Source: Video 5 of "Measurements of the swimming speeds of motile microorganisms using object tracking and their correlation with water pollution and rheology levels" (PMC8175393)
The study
The authors film free-swimming Paramecium aurelia, a single-celled ciliate, in small open wells, follow each cell with object-tracking software, and measure swimming speed in media of different viscosity or with added pollutants.

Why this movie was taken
It covers the volatile organic compounds, tetrachloroethylene and trichloroethylene. A title card says 1X and 5X the permissible limit (PL) for drinking water: 40 and 200 µg/l for tetrachloroethylene, 20 and 100 µg/l for trichloroethylene. The control medium in the study is lettuce infusion. Imaging is by inverted light microscope, 5x objective, with no fluorescent marker described. The PDMS well is 1.3 × 1.1 × 1 mm. Recordings were made at 15 frames/s for 3 min; the movie's playback speed is not stated. The study tested 0, 24 and 48 h of exposure; which is shown is not stated. The panel layout, and whether a control or tracking overlays appear, are also unknown. The movie opens and closes with text cards.

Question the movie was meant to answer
How do Paramecium cells move in water containing each compound at the two concentrations?

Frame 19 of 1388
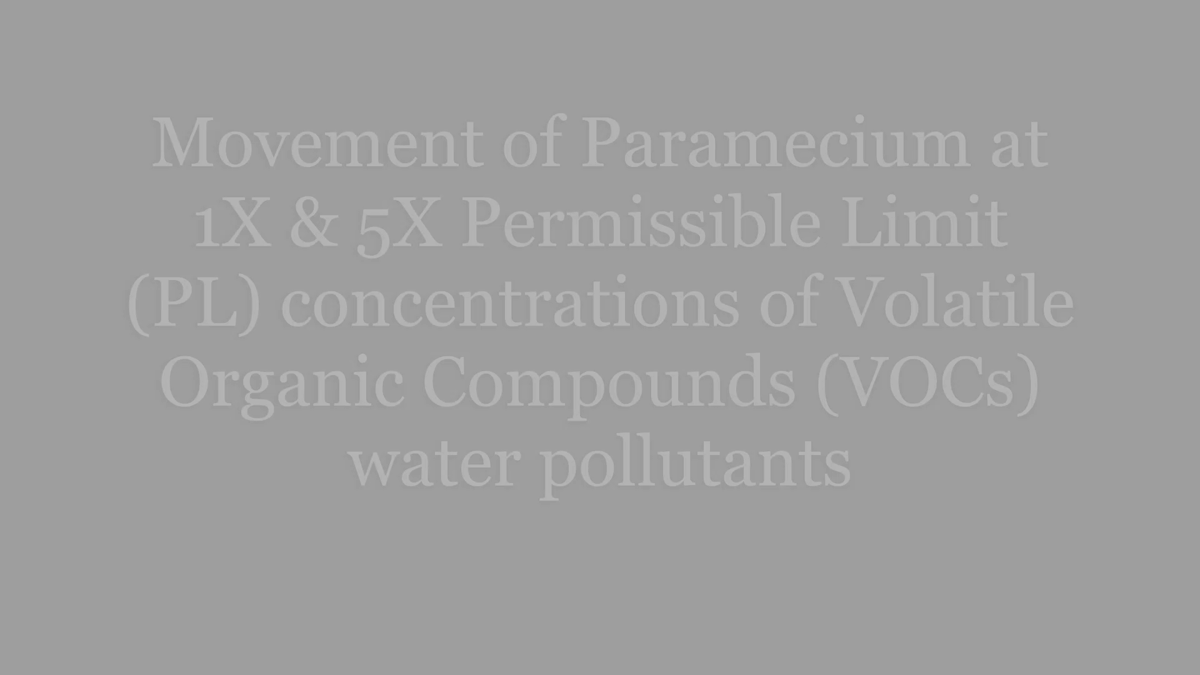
Paramecium aurelia is a single cell, known from other work to be roughly 0.1 to 0.15 mm long, that swims by beating thousands of cilia in coordinated waves along a left-handed helix. Dynein motors, fuelled by ATP, bend each cilium, and the membrane steers the beat. When the front of the cell hits an obstacle, the membrane depolarises, voltage-gated channels in the cilia admit calcium, and the cilia reverse; the cell backs up, turns and sets off again. Touch at the rear instead opens potassium channels, hyperpolarising the membrane and speeding forward swimming. A well about 1.3 mm across is only some ten body lengths wide, so cells should meet its walls often.

The experiment probes whether tetrachloroethylene and trichloroethylene, at one and five times the drinking-water limit, alter this swimming. Both are lipophilic solvents that could enter the membrane and disturb its channels, or reduce the ATP supply to dynein, but at these microgram-per-litre doses the effect may be small or absent.

The cells' present state is unknown: this frame holds only the title card naming the two dose levels, with no Paramecium in view, so it gives no baseline for speed, path or cell number.

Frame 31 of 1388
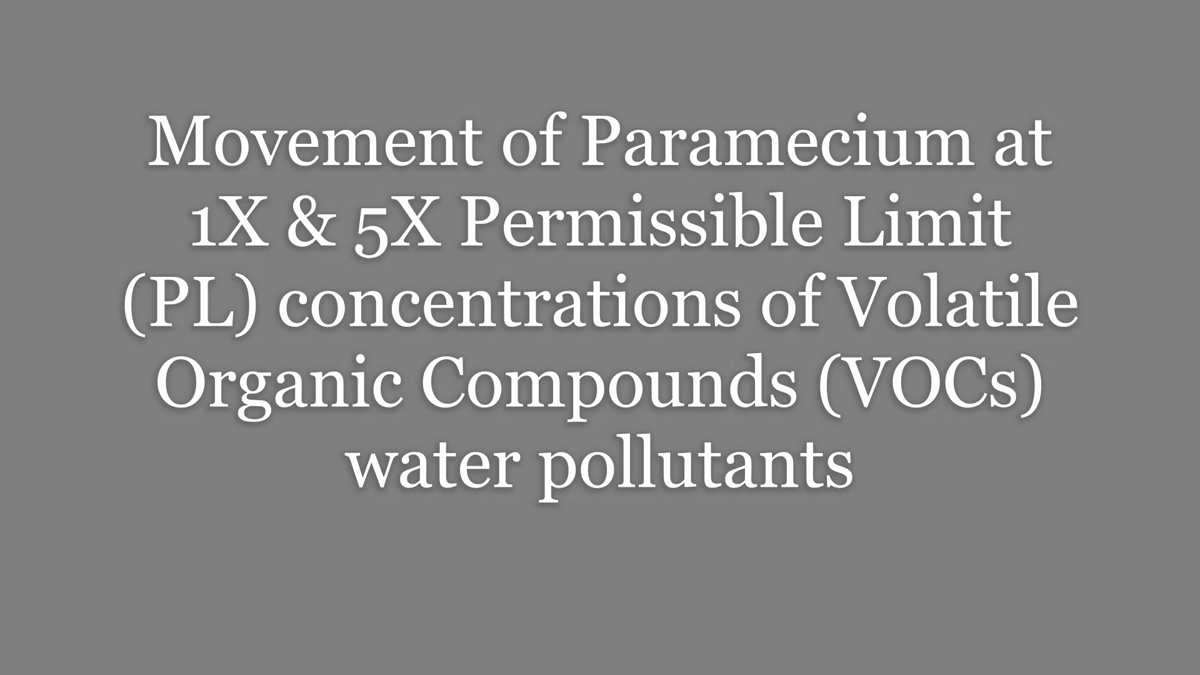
No Paramecium has come into view yet: the title card has only become fully legible, so this interval says nothing about swimming, cell number or response to the solvents.

When cells do appear, two possible effects should look different. If tetrachloroethylene or trichloroethylene limited the ATP supply or the dynein motors, the cilia would probably beat more slowly, and cells would cover less distance along otherwise ordinary paths. If the solvents instead disturbed the membrane channels, the steering should change: more backing up and turning in open water if the membrane depolarised readily, or fewer reversals after hitting the wall if calcium entry were blocked. A dose effect would be more convincing if it were stronger at five times the limit than at one, and if untreated cells in lettuce infusion were available for comparison.

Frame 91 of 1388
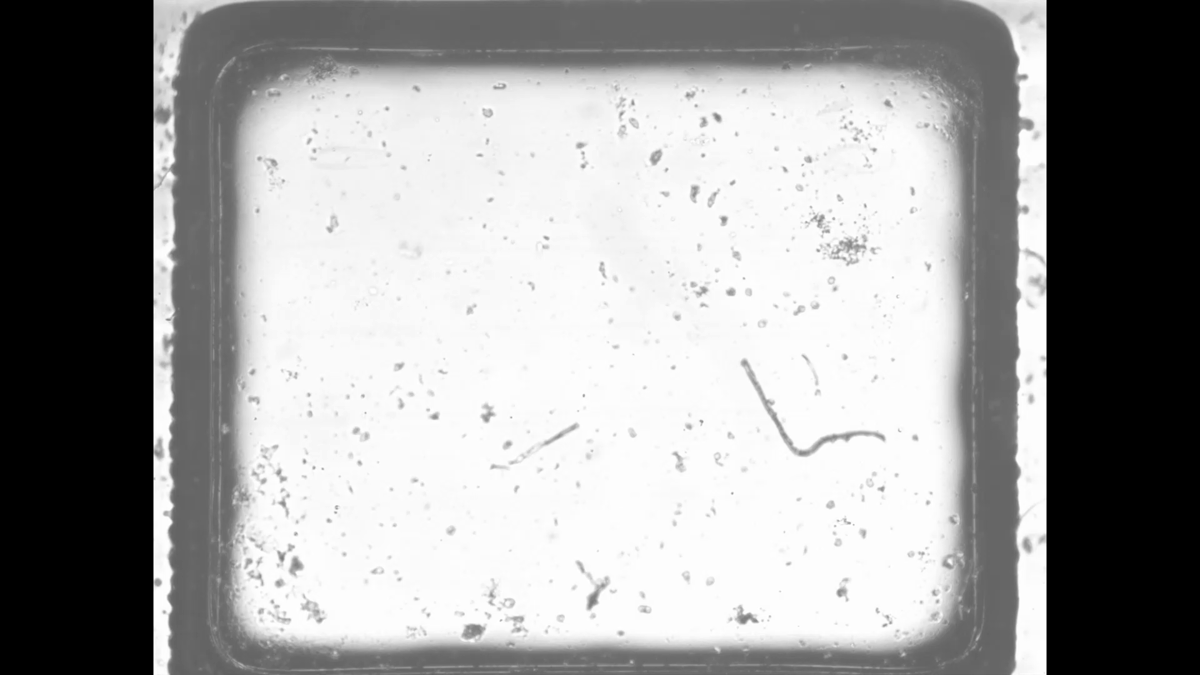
The swimming medium is now in view, but no Paramecium can be identified, so the cells' response to the solvents is still unread. From the usual length of P. aurelia, a cell should be a plump spindle about a tenth of the well's width. The scattered particles are mostly far smaller, and the bent strand and the shorter rod are too thin. These are probably plant fibres and clumps of bacteria or organic matter settled on the floor, as expected if the medium came from lettuce infusion, where bacteria are the ciliate's food. Some of the smallest specks could themselves be living microbes; only movement can show that.

An apparently empty well does not mean dead or immobile cells. The well is about 1 mm deep, so swimmers above the focal plane would blur, and others could be hidden along the dark walls. Nothing here identifies the compound or dose.

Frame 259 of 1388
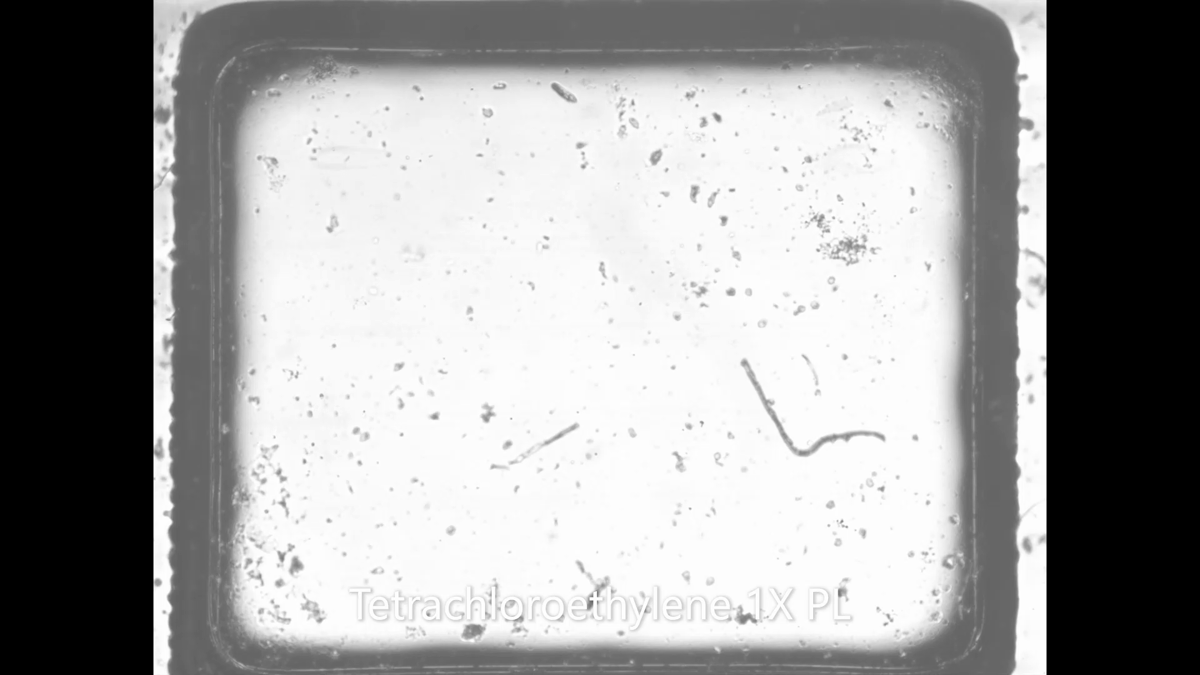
One Paramecium is now clearly swimming under the 1X tetrachloroethylene label (40 µg/l), so its cilia are driving sustained forward movement. The cell emerges from the side wall's shadow and crosses the well diagonally toward the adjoining wall. Once in open water it covers about a tenth of its body length per frame, or some four to five body lengths (a fifth of the well's width) in forty frames.

The path is not straight: the cell weaves gently from side to side and its axis swings with it, one cycle taking some 30 to 40 frames and about four body lengths. This is the expected look of a cell rolling along a helix, although the handedness cannot be read in projection. No reversal or sharp turn shows, which argues against frequent spontaneous calcium-driven reversals. It clears the bent strand by more than a body length, so it is not responding to contact there.

Some tiny specks also creep along wavy paths in unlike directions. They are probably bacteria or flagellates, so the medium holds other living swimmers and no general current. One cell, without a control or known playback rate, cannot show whether its speed is normal. It spans only about one twenty-second of the well, perhaps 60 µm, small for P. aurelia.

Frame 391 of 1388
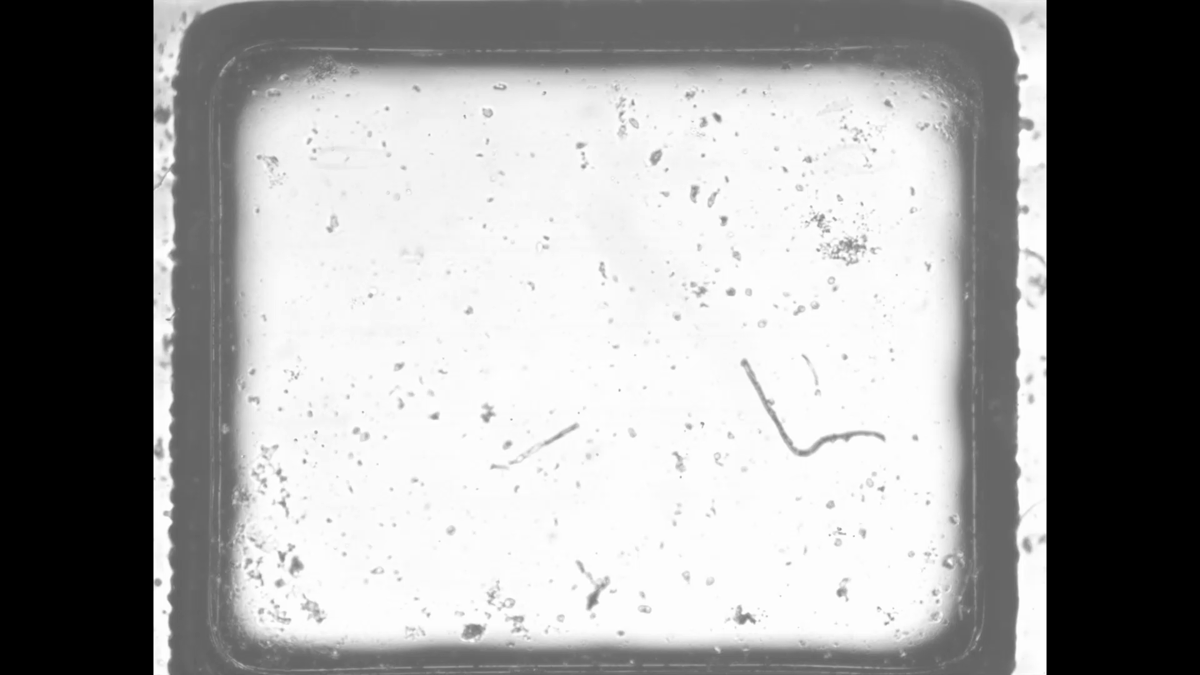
The Paramecium reaches the wall and turns to glide along it rather than visibly backing away. Its long axis swings from the diagonal approach to nearly parallel with the wall, and it continues in the same general direction. It keeps most of its speed: averaged along the wall, it still travels at about nine-tenths of its open-water pace. The cilia facing the wall therefore cost it little thrust, and the turn looks like deflection by the surface instead of a stop and restart.

This is ordinary for the animal. In P. tetraurelia meeting pillars, only about one contact in ten set off an avoiding reaction (PMC10206458), and P. caudatum slides along surfaces while cilia touching the wall stall (PMC6284593). The lack of a visible reversal is therefore not evidence that the solvent blocked its channels.

The cell then fades into the dark wall shadow and stays unseen. Its final state is unknown. The caption goes too, but the unchanged debris identifies the same 1X tetrachloroethylene well.

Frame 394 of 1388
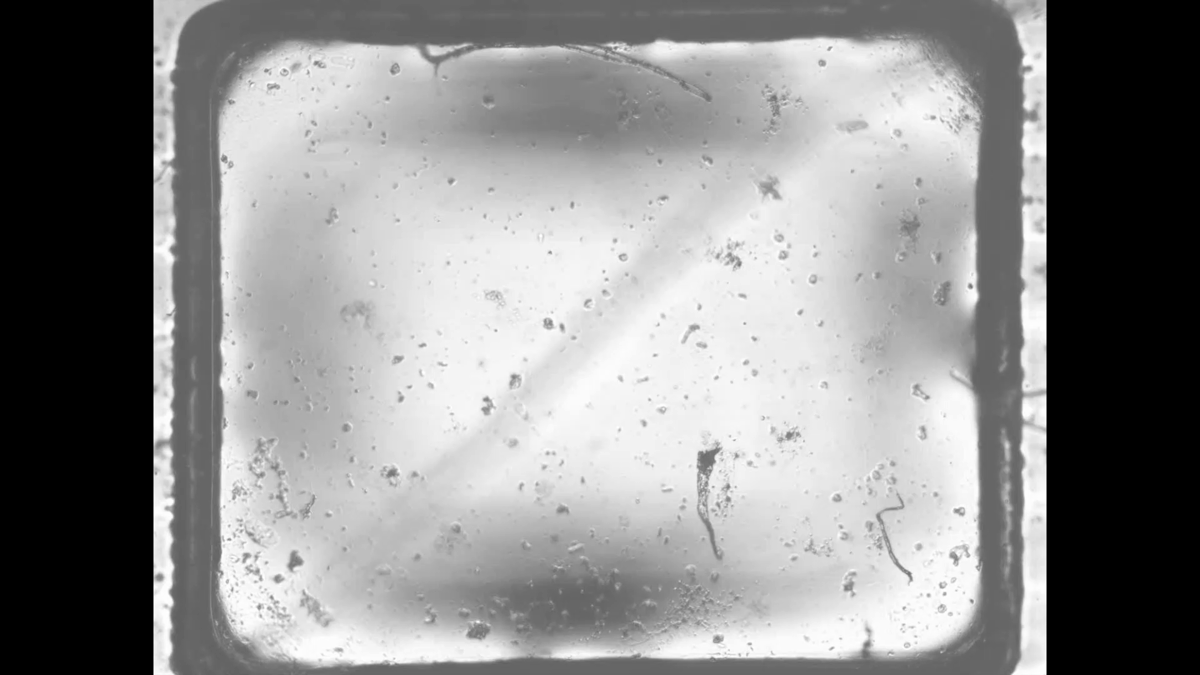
A new recording begins here, so the Paramecium last seen gliding along the wall cannot be followed further, and nothing in this interval is a response of that cell. The bent strand and rod are gone and other fibres and clumps have appeared within three frames, far too abruptly for swimming or settling.

Several clumps, especially in the lower left corner, keep their places. The same well was therefore probably refilled, with some organic matter stuck to its floor; settled debris alone is a weaker identifier of a recording than I implied.

One small elongated body near the upper right corner, about one twenty-fifth of the well's width long, matches the earlier cell in size and could be a Paramecium. Only movement can separate it from debris. The broad shadows, perhaps from a curved liquid surface, could hide other swimmers. No label yet gives the compound or dose, so no comparison with 1X tetrachloroethylene is possible.

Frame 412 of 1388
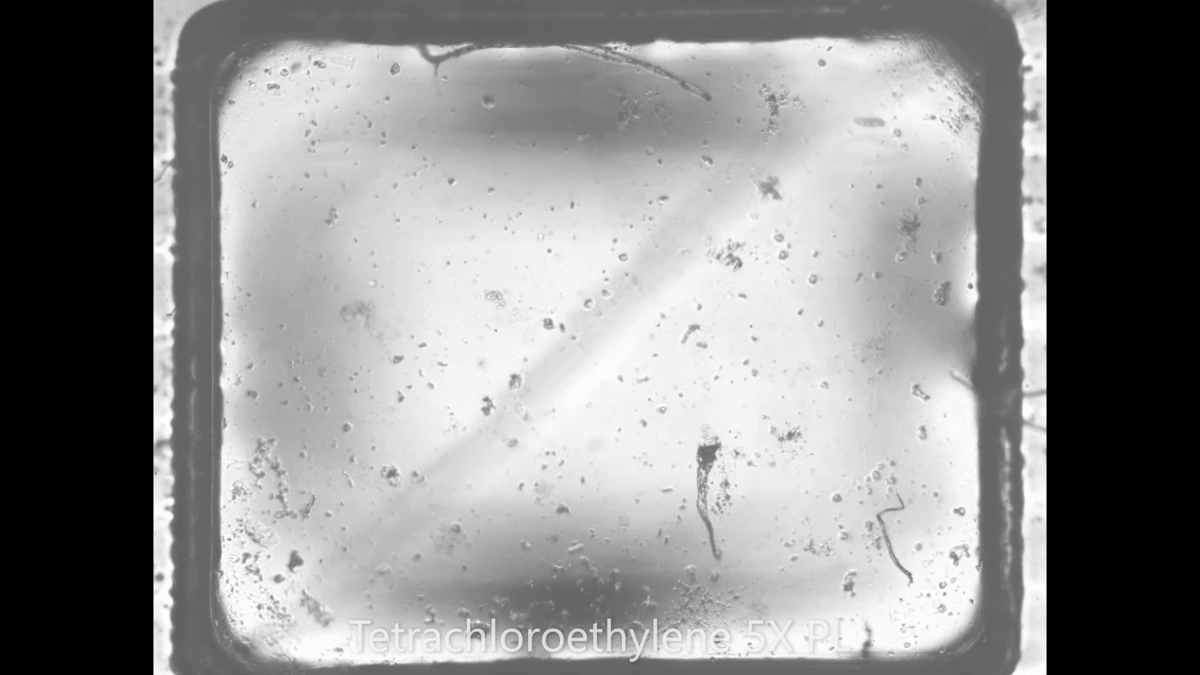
The small elongated body near the upper right corner is probably a live Paramecium under its own power: it advances along its long axis toward the side wall while nearby debris stays fixed. The label now gives the treatment as tetrachloroethylene at 5X, or 200 µg/l.

The cell creeps about half a body length over the interval, without visibly stopping or turning back, and its axis tilts slightly as it goes. Frame for frame this is only about a quarter of the 1X cell's open-water pace. A weaker ciliary beat under the solvent could explain that, but so could browsing close to the floor, where drag is higher, the end of an avoiding reaction, or a different playback rate. It is in focus with the settled debris, which favours a position near the floor. Front and rear cannot be told apart, so slow backward swimming remains possible. One short stretch cannot establish a dose effect.

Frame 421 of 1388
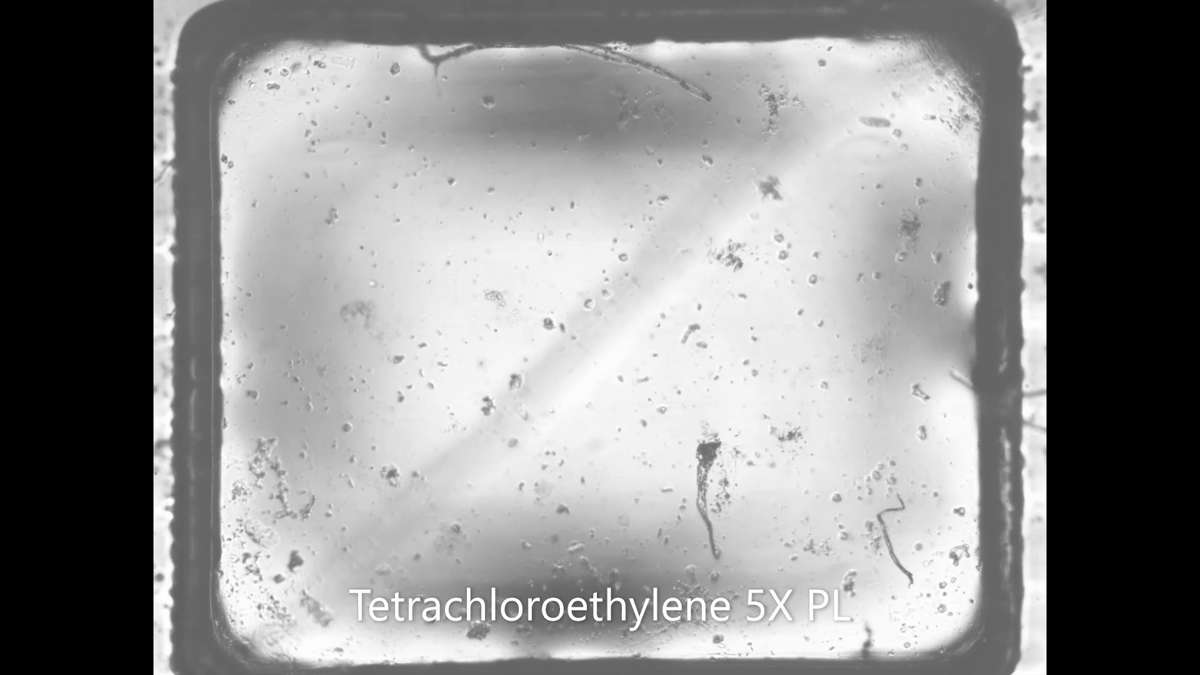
The Paramecium near the upper right corner keeps creeping toward the side wall, gaining about a quarter of a body length in half as many frames as the last interval. Its pace is therefore roughly unchanged, with no visible burst, stop or turn. Such sustained slowness makes the end of a brief avoiding reaction less likely, since a recovering cell would normally speed up. Browsing along the floor, or a weak ciliary beat, fits better.

If each movie frame were one recorded frame at 15 frames/s, the cell would move at about 20 µm/s, but the 1X cell would then manage only about 0.1 mm/s, far below the roughly 1 mm/s usual for Paramecium (PMC8208649). The conversion is therefore doubtful, and only the frame-for-frame contrast between the cells is useful. Tiny specks nearby creep in unlike directions, so a general current is unlikely to be carrying the cell. No other Paramecium is evident, so this cannot yet be called an effect of 5X tetrachloroethylene.

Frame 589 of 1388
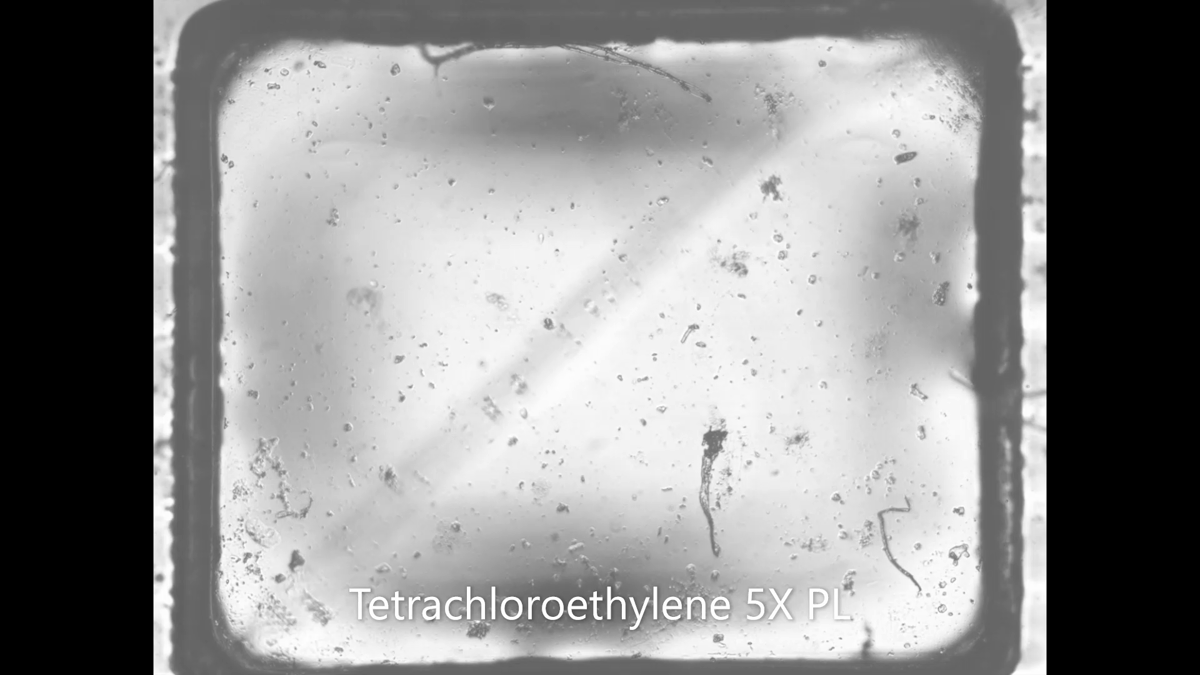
The Paramecium twice breaks off its slow glide, and the second time it backs up and pivots in what looks like an avoiding reaction. First its front slides against a small round clump. The cell then slips back by roughly a sixth of its length, swings through about 50 degrees and sets off along the side wall. It covers about one and a half body lengths there, speeding up to roughly a third of the 1X cell's pace, so its ciliary drive is not fixed at the earlier crawl.

Then both ends of the cell shift backward along its axis, by about a third of a body length. Next the former front lifts out of the plane until the cell looks only about half as long, while the other end stays put, and it comes down lying roughly across its former heading. Backing followed by a swing of the front about a still rear is the known form of the reaction (PMC8208649). The ciliary reversal behind it is normally set off by calcium entry, so calcium-driven reversal probably still works in 5X tetrachloroethylene.

Touching the clump could explain the first turn. The cause of the second is unclear: a clump lay close beside the front, and the wall was some body lengths away. Neighbouring debris neither backs nor rotates, so flow is not the cause.

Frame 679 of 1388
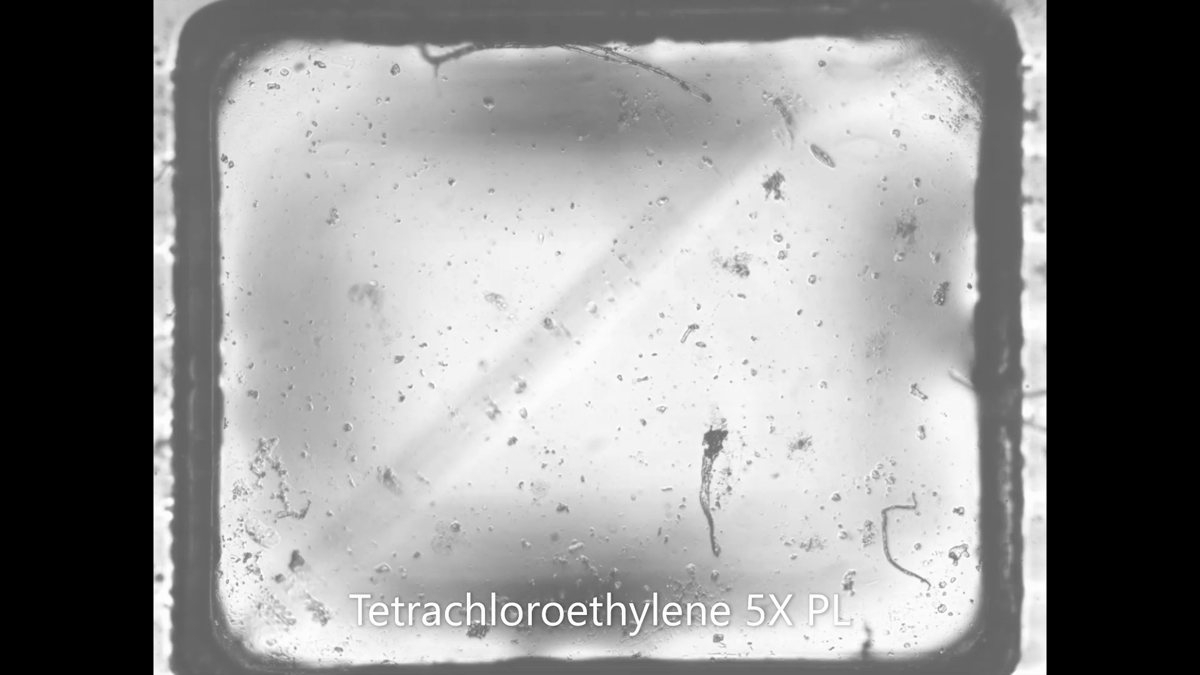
The Paramecium has come out of its pivot and is travelling again, so its cilia are giving net thrust on a new heading. It leaves the side wall, covering a little more than two body lengths in all, and its pace more than doubles, to about a third of the 1X cell's. Meanwhile its axis swings by roughly 60 degrees and the path bends with it, so steering and propulsion are acting together. Its outline and internal texture also change, probably as it rolls.

Resumed forward swimming in a new direction completes the sequence of backing, pivoting and departure, so the earlier backward shift was probably a real reversal and the leading end is now probably the front. The speeding up argues against a fixed loss of ciliary power; recovery from a slow avoiding reaction, or browsing, fits better. Tiny specks move in unlike directions, so a current is unlikely to be carrying the cell. It remains slower than the 1X cell in open water, but that is still one cell per dose.

